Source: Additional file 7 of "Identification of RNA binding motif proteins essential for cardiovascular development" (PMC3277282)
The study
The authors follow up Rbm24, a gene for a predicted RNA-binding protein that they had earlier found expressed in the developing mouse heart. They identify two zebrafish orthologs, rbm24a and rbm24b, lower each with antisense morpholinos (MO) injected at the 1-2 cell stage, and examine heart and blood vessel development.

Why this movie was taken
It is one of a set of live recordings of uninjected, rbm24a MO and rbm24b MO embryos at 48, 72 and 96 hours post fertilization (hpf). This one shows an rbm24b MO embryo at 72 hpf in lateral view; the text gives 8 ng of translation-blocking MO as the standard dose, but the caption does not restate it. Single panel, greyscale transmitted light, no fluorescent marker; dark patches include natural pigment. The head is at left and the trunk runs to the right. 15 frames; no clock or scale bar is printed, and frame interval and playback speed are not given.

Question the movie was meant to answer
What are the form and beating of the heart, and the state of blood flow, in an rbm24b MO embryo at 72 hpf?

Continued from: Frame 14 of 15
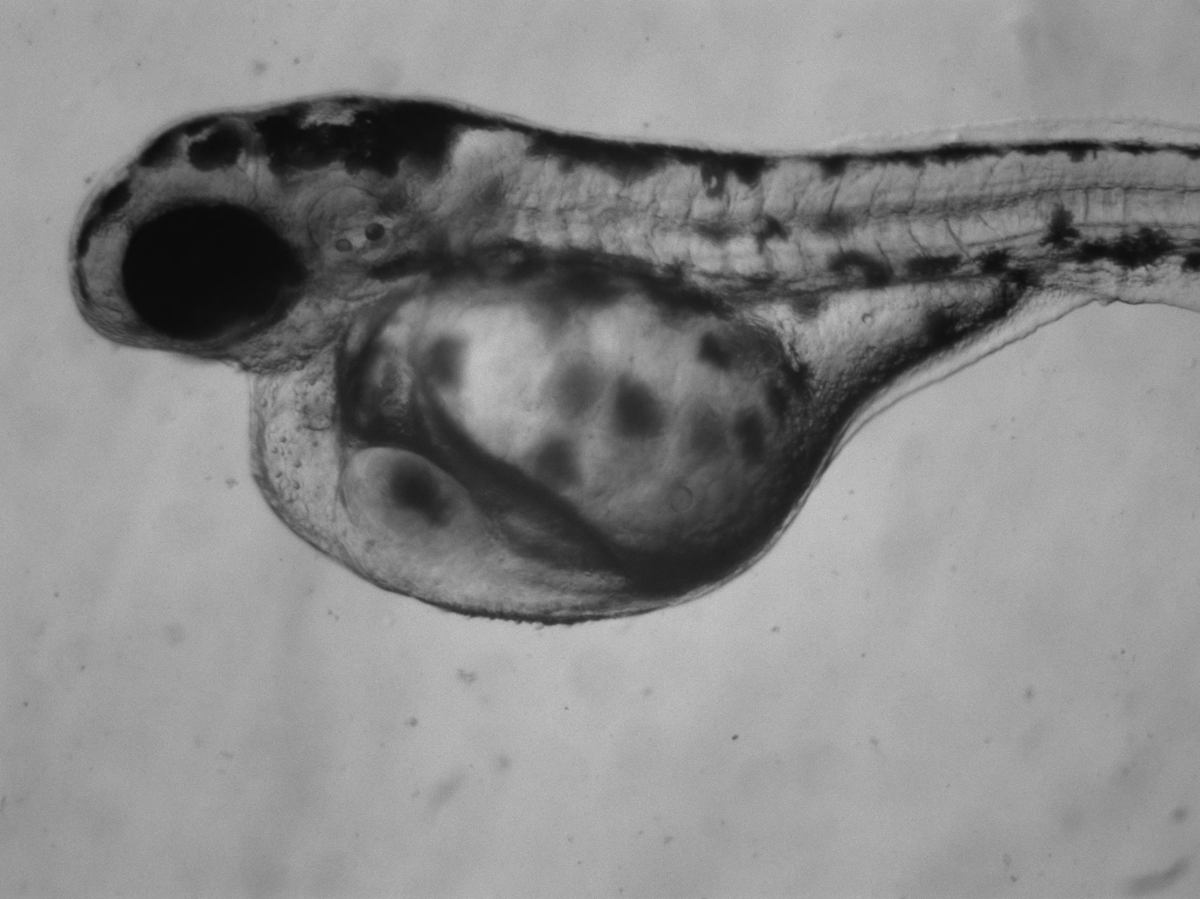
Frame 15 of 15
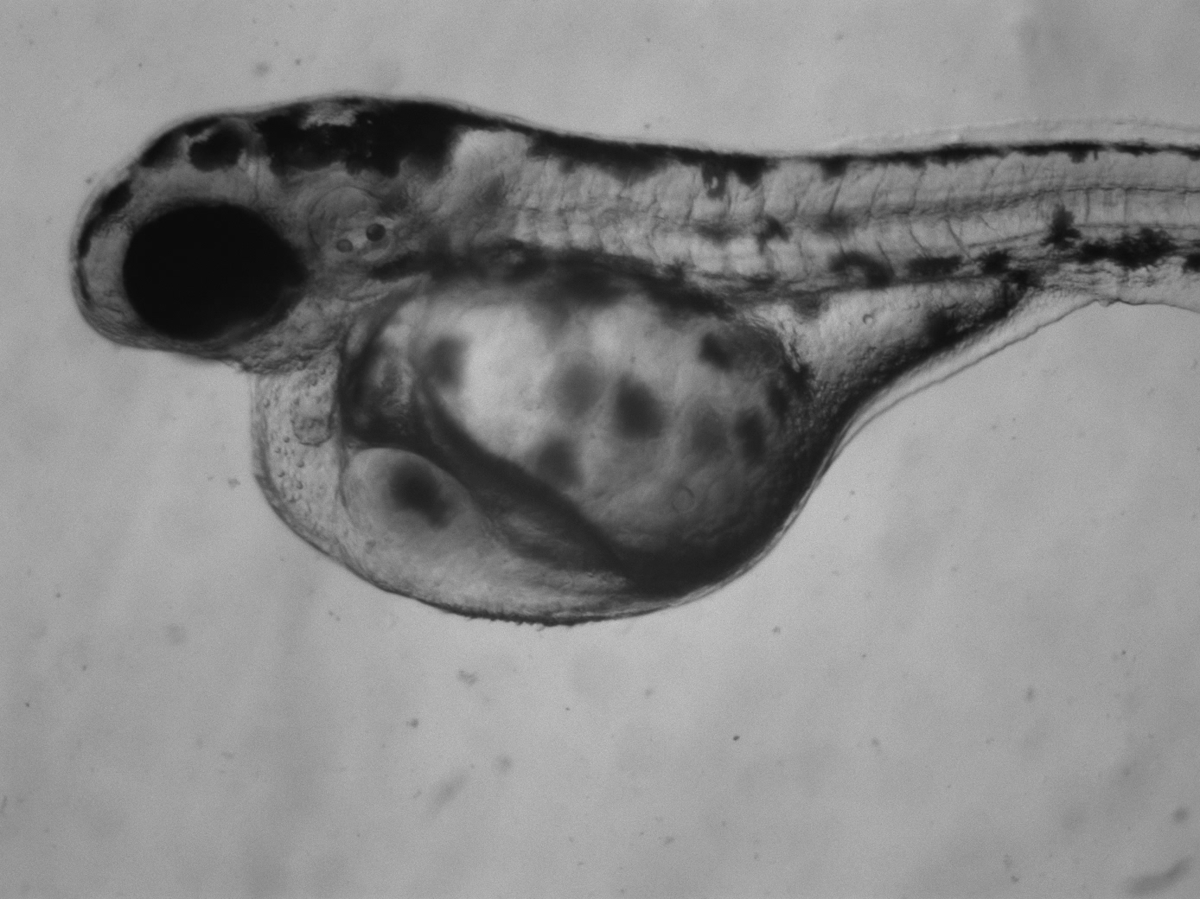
The heart ends the recording in relaxation: its lower end has gone from short and blurred back to a rounded, crisp-walled sac about as long as in earlier filled states, and the pericardial wall is again drawn slightly inward. The line along the yolk lies nearly straight this time, so its slackening is not a fixed companion of the full sac.

Across the movie, the cardiomyocytes contract and recover repeatedly. Alternate frames drift smoothly, one set from compact to extended and the other from extended to compact, which is what a steady heartbeat gives when it is sampled about twice per beat, or more sparsely with whole beats skipped. If the frames are evenly spaced, the pacemaker therefore fires regularly here. The organ is small, apparently stretched between jaw and yolk, and poorly looped if it has two chambers at all. Grainy contents in the sac could be wall or a few cells, but no dense red-cell bolus fills it, and the oedema persists.

Beneath the notochord no cells stream, whereas an uninjected 72 hpf embryo recorded in the same series shows two bands of moving cells there. Red-cell flow is therefore absent or far below normal, though pigment could hide a trickle. Whether low output, poor filling or scarce red cells comes first, and whether loss of Rbm24b acts directly on the heart, remains open.

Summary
In a 72 hpf zebrafish, the heart normally drives blood from atrium to ventricle, then to the gill arches and trunk, before it returns across the yolk. In this rbm24b MO embryo the heart beats but shows no sign of moving much blood. At frame 1 it is a compact, poorly outlined body beneath the jaw, in a greatly swollen pericardium. By frame 2 its lower end extends into a rounded, thin-walled sac, and through frame 15 it alternates between short, blurred states and extended ones. In frames 7 to 13 the extended sac is broad and swings away from the yolk, while the outline above it fades. The front pericardial wall is drawn toward the heart with the extended sac and recovers, most clearly in frames 9, 11 and 13, by about a tenth of the sac's width. Cardiomyocytes recover between contractions, with no arrest seen, and the oedema persists. Eye, ear and segmented muscle are present, so body patterning is not grossly lost, although other work reports disturbed somites, small eyes and ears and a short jaw in rbm24b morphants (PMC4149414). Weak output could cause the oedema, or the fluid could stretch and hamper the heart. Only frame order is known, so the recording gives no times in seconds.

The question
Largely answered for form and beating, partly for flow. The heart is small, narrow, apparently stretched between jaw and yolk, and surrounded by severe pericardial oedema (all frames). No normal two-chambered loop is resolved. Repeated beating is clear (compare frames 1, 2, 9, 12 and 15). Odd frames drift smoothly from compact to extended and even frames the other way, which fits one regular rhythm sampled about twice per beat, or an alias of it, if frames are evenly spaced. The rate and an atrium-to-ventricle sequence cannot be read. No dense red-cell bolus crosses the heart. Beneath the notochord no cells stream, while the uninjected 72 hpf embryo of the same series shows two strong bands of moving cells. Trunk red-cell flow is therefore absent or greatly reduced; pigment could hide a trickle, and clear plasma is invisible. With one embryo, the defect cannot be assigned specifically to Rbm24b loss; in other work rbm24b mRNA reduced the somite and craniofacial defects of morphants (PMC4149414), which does not settle the heart.

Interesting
1. The thin line along the front of the yolk stands away when the sac is broad and swung forward (clearest in frames 7, 9 and 11), but less in frame 13 and hardly in frames 2, 4 and 15, when the sac is also long. It probably slackens during only part of the beat, as a stretched inflow tract or tugged pericardial lining. I am moderately sure of the link to the beat, but unsure of its identity. High-speed imaging with a myocardial reporter and an endothelial reporter would tell.

2. The second outline above the sac is clear in frames 6, 8, 10 and 12 and fades in frames 7, 9, 11 and 13, opposite to the broad lower sac. This could be two chambers of an unlooped heart emptying in turn, or one tube swinging up and down. Confidence in the alternation is good, in its meaning low. Chamber-specific myosin staining and calcium imaging would test chamber identity and conduction.

3. The sac shows only grainy grey contents despite repeated extension. Red cells may be few, pooled elsewhere, or kept out by poor return. I am fairly sure no dense bolus appears, but unsure why. A gata1 reporter, haemoglobin staining and injected tracer would separate anaemia from failed flow; rescue of the heart with MO-resistant rbm24b mRNA, or a mutant, would test specificity.

